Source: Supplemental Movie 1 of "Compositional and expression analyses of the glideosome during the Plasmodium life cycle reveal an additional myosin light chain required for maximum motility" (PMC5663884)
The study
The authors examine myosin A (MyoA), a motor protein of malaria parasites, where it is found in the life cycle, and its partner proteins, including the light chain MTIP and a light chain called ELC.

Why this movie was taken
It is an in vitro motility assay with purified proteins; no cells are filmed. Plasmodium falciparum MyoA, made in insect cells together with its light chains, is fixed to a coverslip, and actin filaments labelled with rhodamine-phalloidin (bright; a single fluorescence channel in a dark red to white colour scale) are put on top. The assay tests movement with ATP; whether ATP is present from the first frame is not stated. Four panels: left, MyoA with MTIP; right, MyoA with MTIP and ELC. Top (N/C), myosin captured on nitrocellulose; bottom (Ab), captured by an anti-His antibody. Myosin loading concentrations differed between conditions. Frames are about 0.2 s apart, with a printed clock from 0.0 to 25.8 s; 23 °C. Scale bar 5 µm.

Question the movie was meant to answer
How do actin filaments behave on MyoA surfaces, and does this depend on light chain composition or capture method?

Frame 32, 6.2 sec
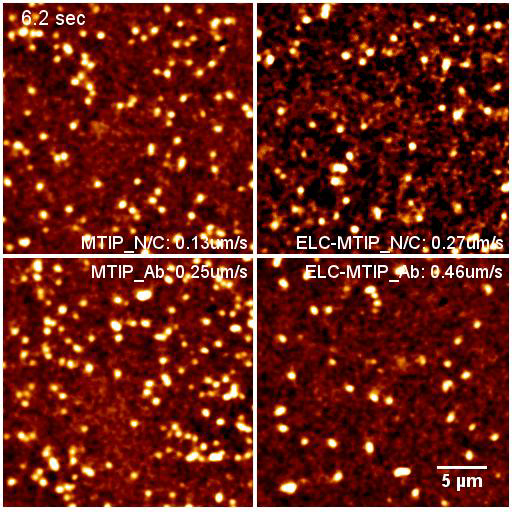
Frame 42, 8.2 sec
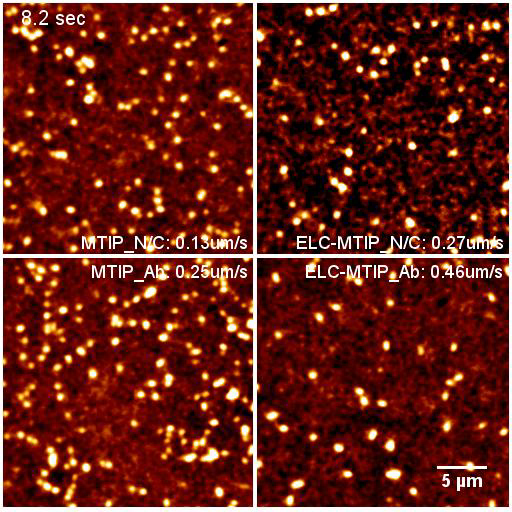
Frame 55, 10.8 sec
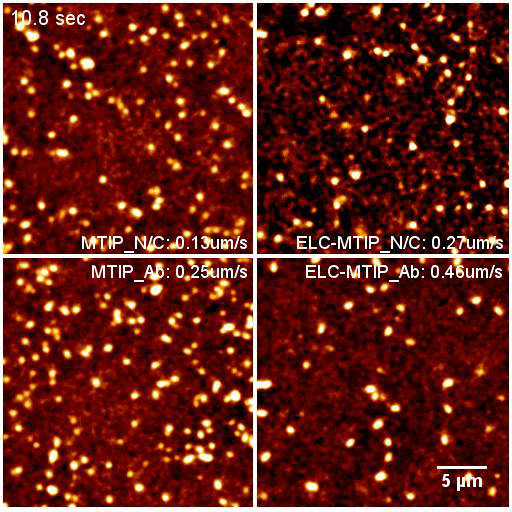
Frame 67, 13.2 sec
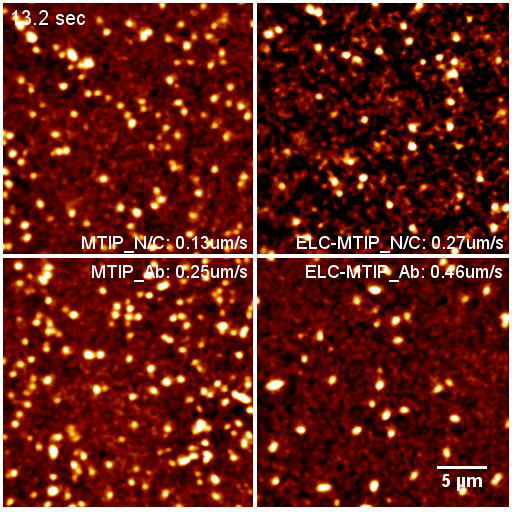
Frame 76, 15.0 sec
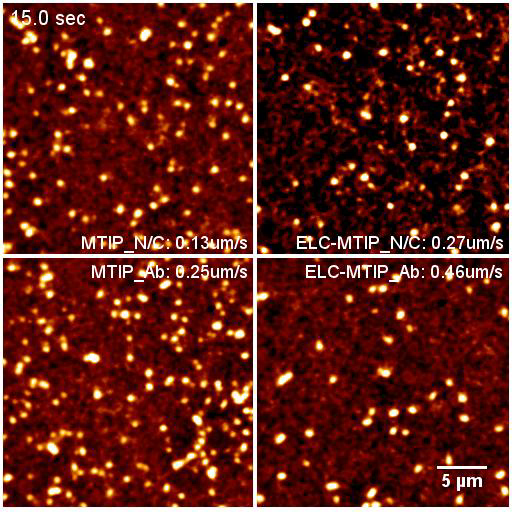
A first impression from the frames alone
One filament seems to make several full-speed runs of roughly 1 µm separated by pauses of seconds, on a roughly continuous course. Seen: the notes describe separate runs, but the sheets suggest several belong to one filament. It advances about 1 µm from 4.4 to 7 s and hardly moves to about 11 s. It then runs about 0.8 µm near 12 s, 1 µm from 13.2 to 14.6 s and 1 µm around 17-19 s, with pauses between, holds to about 23 s and runs again. Run lengths look similar while pauses vary from under 1 s to about 4 s. Inference: sparse gripping heads act as brakes. Run length would then report their spacing relative to filament length, and pause length their bond lifetime. This would separate braking from a generally slow motor. Identity is least certain where neighbours are close, near 13.2-14 s and 17.6-18.4 s.

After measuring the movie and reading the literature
One actin filament glides, nearly stalls, glides again
On the nitrocellulose surface carrying malaria myosin with both light chains, one actin filament really does alternate between gliding and near-stops for 20 seconds, as do about half of the 24 moving filaments measured there, but why it stalls was not tested and gripping heads acting as brakes are not shown.

What makes the filament stall was not tested: this movie gives no head density, filament length or light-chain occupancy, and has no panel with added inactive heads. What follows is a description of movement with a weaker inference about cause.

The first reader proposed that several stop-and-go movements belong to one filament. They do. The spot is found in 102 of 102 frames from 4.0 to 24.2 s, with no exchange at the doubtful times. It travels 5.8 um. Fast stretches reach 0.48-0.65 um/s and slow ones fall to 0.03-0.10 um/s, the longest lasting about 3.6 s. The spread of speed, 0.185 um/s, is far above the 0.024 that position error would give.

Two details fail. Run lengths range from 0.26 to 1.38 um and are no more regular than chance plausibly gives. And the run near 12 s is at about half speed, while slow stretches mostly creep forward.

The filament is ordinary for its surface: 14 of 24 moving tracks there pause at least twice below half their own mean, against 44 of 57 on nitrocellulose with MTIP alone, 30 of 103 on antibody with MTIP and 3 of 27 on antibody with both light chains. At overlapping mean speed the MTIP surfaces still differ in time near rest, but not in speed spread. The two surfaces with both light chains cannot be separated at matched speed, with very few tracks. Each condition is one field.

On/off braking is not supported. A test that recovers simulated on/off motion in 92% of trials does not prefer it here. Filaments crossing another's pause site on nitrocellulose slow there about as often as chance, 8 of 14 and 1 of 2. Against my reading, pooled speeds do prefer two states, one antibody panel shows an unexplained link between place and speed, and random fluctuation reaches the longest pause in only 12-17% of matching simulations. Softer or moving resistance therefore remains possible.

The paper calls over 95% of the motion smooth, infers few dead heads and plots averages per filament. It does not report pauses. Its single-head binding times are far shorter than these stalls, though for another construct. Pausing itself is known: the nearest paper produces it with added non-motile myosin, and another states that zero-speed phases come with random myosin placement. What is left as new is a small count of stalls for this motor on two kinds of surface.

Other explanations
1. Sparse fixed gripping heads as on/off brakes, run length = spacing, pause = bond lifetime (the reader's view), about 15%. Against: two states do not beat one Gaussian for this filament (BIC 3 against 1), and the test had power: simulated on/off motion gave so unfavourable a result in only 5% of 200 and preferred two states in 92%. Filaments crossing another's pause site were slower there than their own average in 8 of 14 cases (MTIP) and 1 of 2 (ELC-MTIP) on nitrocellulose, about chance and underpowered; speed correlation at shared places -0.07 and -0.10. Pooled run CV 0.97 and pause CV 1.36 in this panel show no preferred length, though randomly scattered brakes would also give that. For: pooled panel speeds prefer two states (BIC -260 against -55), which differences between filaments could also cause; ELC-MTIP antibody shows place-linked speed (r 0.39, p 0.003, one of four tests, 15 pairs, unexplained).
2. One mean speed with random fluctuation lasting about 0.3-0.6 s and no separate paused state, not excluded. It reproduces the speed spread, but the longest pause in only 12-17% of matching runs, and 95% of its simulations give a BIC gap as low as or lower than observed, so the filament sits at the bimodal edge. It describes the motion and overlaps with the best explanation.
3. Loss of contact or drive in a short filament: it appears and disappears, and the Methods passage lists no methylcellulose. Untested.
4. Partial ELC loss: cannot be the sole cause, as MTIP-only nitrocellulose is at least as intermittent (44/57).
5. A normal MyoA head holding for seconds: unlikely; Fig. 8E bindings decay at 6.9-53 per s even at micromolar or lower ATP, though with GST-MyoA.
6. Identity swap, drift or splicing: under 3%.

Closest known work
Nearest, PMC5524339 (opened): a little strongly binding non-motile myosin among muscle heads makes filaments alternate pauses and constant-speed runs. Same: single-filament run-and-pause trajectory. Differs: brakes added on purpose, two phases easily distinguished, run speed raised about twofold.
PMC6445948 (opened): random myosin distribution gives phases of reduced or zero speed; a general statement that covers this observation.
PMC5702669 (opened passages): same motor, biotin-tag capture, ATP-insensitive heads blocked, methylcellulose, about 3.8 um/s at 30 C; no pauses found in the passages read.
PMC6494787 (opened passages): dead-head removal; keeps paths with CV below 0.2.
PMC7553781 (opened passages): average MyoA speeds and utrophin load.
Left as new: only the count of stalls for MyoA on two capture surfaces, in one field each.

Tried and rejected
Track swap; constant speed plus noise; drift or movie-wide stop-start; duplicated frames; equal 1 um runs; crowding as source of pauses (all 24 tracks of this panel uncrowded); brightness dependence (none, saturated); shared pause sites on nitrocellulose (8/14, 1/2). Corrected from my first version: fixed-threshold paused shares (66/50/22/8%) exaggerated slow panels and are replaced by thresholds relative to each track; 'similar fluctuation around a lower mean' is not general, since ELC-MTIP nitrocellulose has larger SD than MTIP antibody at matched speed (0.158 against 0.100, p<0.001). Searches found nothing closer.

